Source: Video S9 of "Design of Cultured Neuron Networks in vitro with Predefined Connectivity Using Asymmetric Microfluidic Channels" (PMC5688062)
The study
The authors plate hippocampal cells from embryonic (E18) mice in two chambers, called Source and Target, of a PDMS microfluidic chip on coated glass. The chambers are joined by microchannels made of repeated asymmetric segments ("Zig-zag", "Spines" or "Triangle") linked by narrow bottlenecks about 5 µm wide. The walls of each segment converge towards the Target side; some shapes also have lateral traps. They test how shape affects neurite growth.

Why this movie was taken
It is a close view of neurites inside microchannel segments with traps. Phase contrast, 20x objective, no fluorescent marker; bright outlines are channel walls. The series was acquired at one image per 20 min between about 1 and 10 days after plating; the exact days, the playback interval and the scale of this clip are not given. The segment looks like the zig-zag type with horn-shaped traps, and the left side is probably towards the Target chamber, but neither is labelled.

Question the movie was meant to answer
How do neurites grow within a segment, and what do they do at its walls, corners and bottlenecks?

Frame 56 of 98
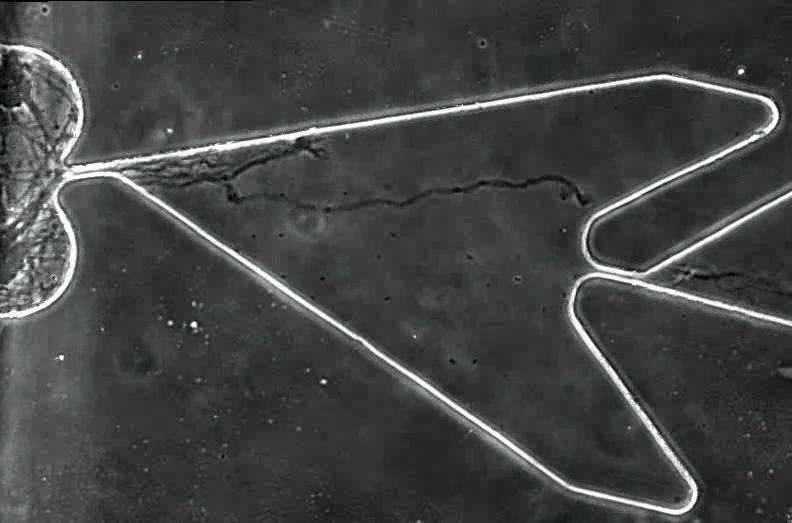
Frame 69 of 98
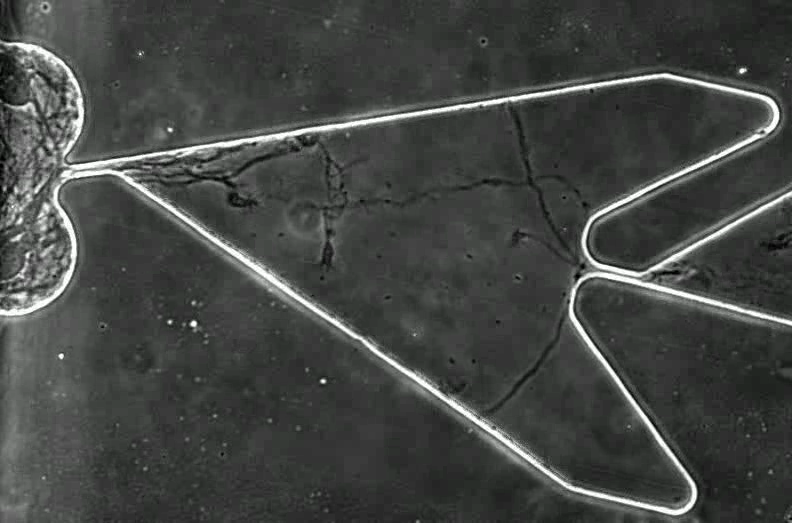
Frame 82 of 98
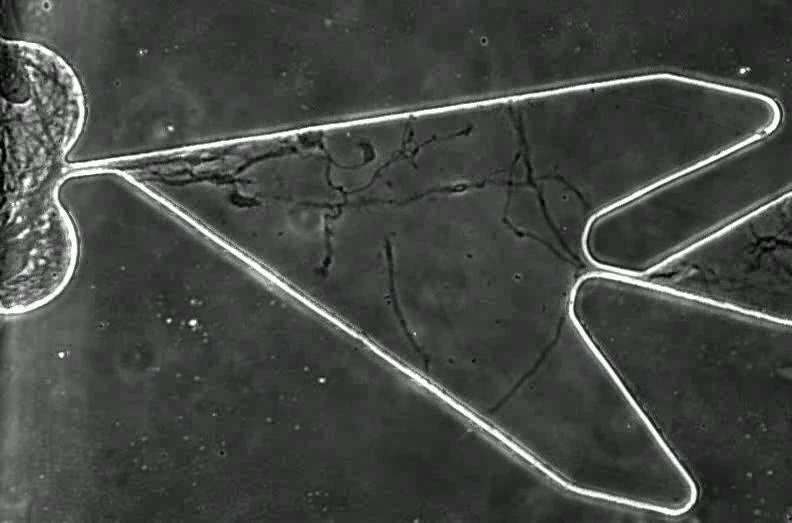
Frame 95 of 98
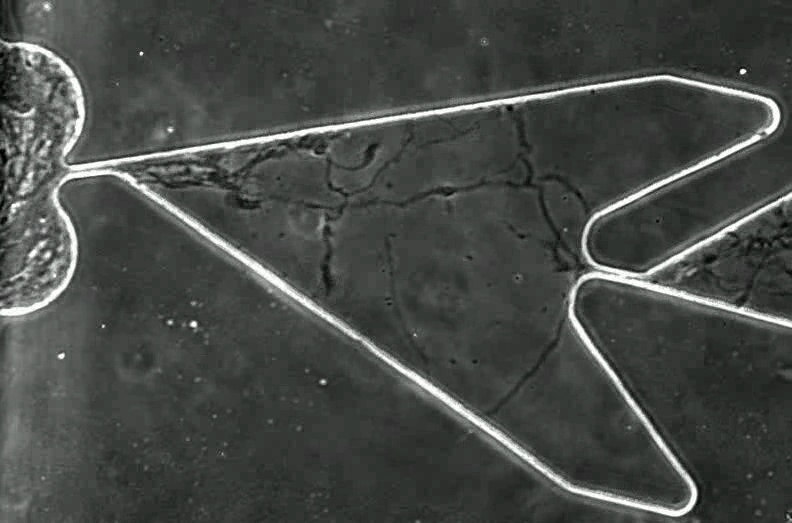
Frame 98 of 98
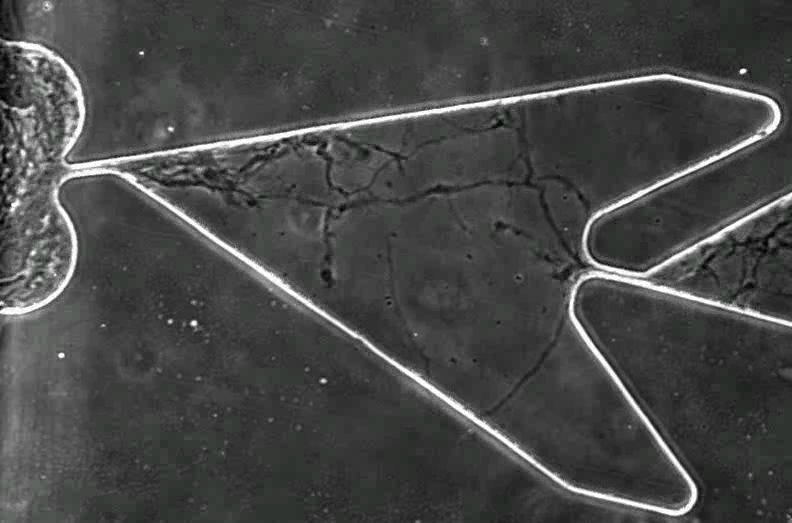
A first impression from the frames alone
Possible break of the long neurite at the fork, with a coiled stump, a beaded distal part and later rebuilding. Frames: at 56 one dark shaft runs from the fork kink to near the upper trap corner. By 59 the kink is a coiled knob with a frayed end, the stretch next to it is nearly invisible, and the rest is pale and beaded. From about 84-89 the shaft is dark again, while the stretch by the knob recovers last. At 98 the knob loosens and frayed processes run onto the shaft. Inference: the neurite may have snapped or nearly snapped at the fork, so the knob is a recoiled stump or retraction bulb, the beaded shaft is a detached or starved distal part, and far-end neurites then used it as a scaffold while the stump resprouted. Coils and bulbs on injured stumps and beading of cut axons are established. The notes treat thinning, knob and bundling separately; this would link them. A faint line beside the knob may persist, so continuity is unresolved, and a likely recording gap hides the event.

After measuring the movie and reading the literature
Long nerve fibre thins; a snap is unproven
In the one nerve fibre examined, what looked like a snap with a coiled stump is better read as a fibre that paled along its length around the time it ran ahead, beside a separate tip that curled at the fork, although the last few micrometres at the fork cannot be seen.

The decisive test cannot be run: whether the neurite is continuous through the knob is hidden by the knob and its halo over about 4 um. What follows concerns one neurite in one culture.

The neurite crept past a fork for about 40 frames, then ran across the segment between frames 53 and 57. The first reader saw a coiled knob at the fork and a pale shaft, and suggested a snap.

The knob and the paling are real. The fork body becomes ring-like at 58, its dark area rising from 95-174 px in 53-56 to 287. But paling of the mid-shaft began at 53-54, before the knob grew, in both S9 (47.5 to 26.6) and S2, the same recording mirrored and separately encoded (119 to 66). Part of that drop may be the thick leading end moving on. Fixed specks rule out focus as the main cause. Both 53-54 and 57-58 are likely recording gaps.

The stretch beside the knob did not vanish. In S9 it was darker than its flanks in 26 of 26 frames from 58 to 83, above the level in empty frames; in S2 this held in 24 of 26 frames for the farther window, but the window nearest the knob was not separated from empty frames. The shaft did not move sideways in any of five windows. The middle, not the knob side, was furthest from recovery at 90-96. Apparent beading reflects paling: absolute variation along the mid-shaft did not rise.

One result goes the other way. At 57-58 the knob-side stretch lost 40% of its contrast, against 18-27% elsewhere, as the knob grew. A break in the hidden part, or a companion process withdrawing into the knob, would explain that, and neither is excluded.

The kink carried a dark body with thin processes before 57, which suggests a second, stalled tip. In S6, one other neurite paled distally and re-darkened with no knob, so paling alone does not imply a break.

The best reading is thinning around fast advance, a separate stalled tip and later bundling; the optical changes are seen, while thickness, identity and cause are untested. Related behaviours are described elsewhere. The paper shows this segment in Fig. 3C and S2, but the passages found and the figures viewed do not discuss the event. A filled membrane label across the knob would settle it.

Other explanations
(a) Full break at the fork with a stump and a detached distal part, about 10%. For: knob growth and the largest proportional knob-side paling coincide at 57-58; cut cortical axons form retraction bulbs that are usually motile (PMC5779230). Against: mid-shaft paling came earlier; no displacement; no retraction of the knob (right edge 247-248 px in 53-54, 253-263 afterwards); a line persists beside it; no fragmentation seen. A break inside the hidden 4 um is not excluded.
(b) A companion process lying on the proximal shaft withdrew into the knob while the main neurite stayed, about 15%. For: knob growth with knob-side paling at 57-58. Against: the earlier mid-shaft loss at 53-54 came with no knob gain (173 to 174 px).
(c) Other or artefact, about 5%. Fixed specks are stable, but compression blurs faint lines and two gaps hide the transitions.

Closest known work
Nearest opened: PMC5660205 (passages): stretched Drosophila axons become thinner along their length. Same: thinning with lengthening. Differs: imposed stretch, embryo, direct diameter measurement; here diameter and tension were not measured.
PMC5478281 (passages): axon shafts zipper into bundles. Same: shafts merging in culture. Differs: olfactory explants, zippers resolved.
PMC5779230 (passages): laser-cut cortical axons form motile retraction bulbs. Same: bulb-like knob. Differs: a known cut.
PMC4584967 (passages): review of force in axon growth; nothing decisive.
Left as new: nothing established; only one ordinary-looking instance in a microchannel.

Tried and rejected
Correlation matching of S9 to S2 did not resolve time (a check wrong orientation, a check flat); the match rests on the same events at the same frame numbers. The maximum-darkness trace was noisy near the knob and was replaced by the flank-minus-centre dip, which gives 21-48 on the clear shaft in 53 and about zero ahead of the tip. A first S2 re-reading used a path misplaced by up to 6 px; in it the 53-54 mid-shaft drop was absent and the window nearest the knob did not exceed empty frames clearly. It was replaced by a path traced in S2 itself, where the mid-shaft drop appears but the nearest window is still not separated. Beading was tested and not supported as a rise in absolute variation. Elapsed time across the gaps was not recovered.

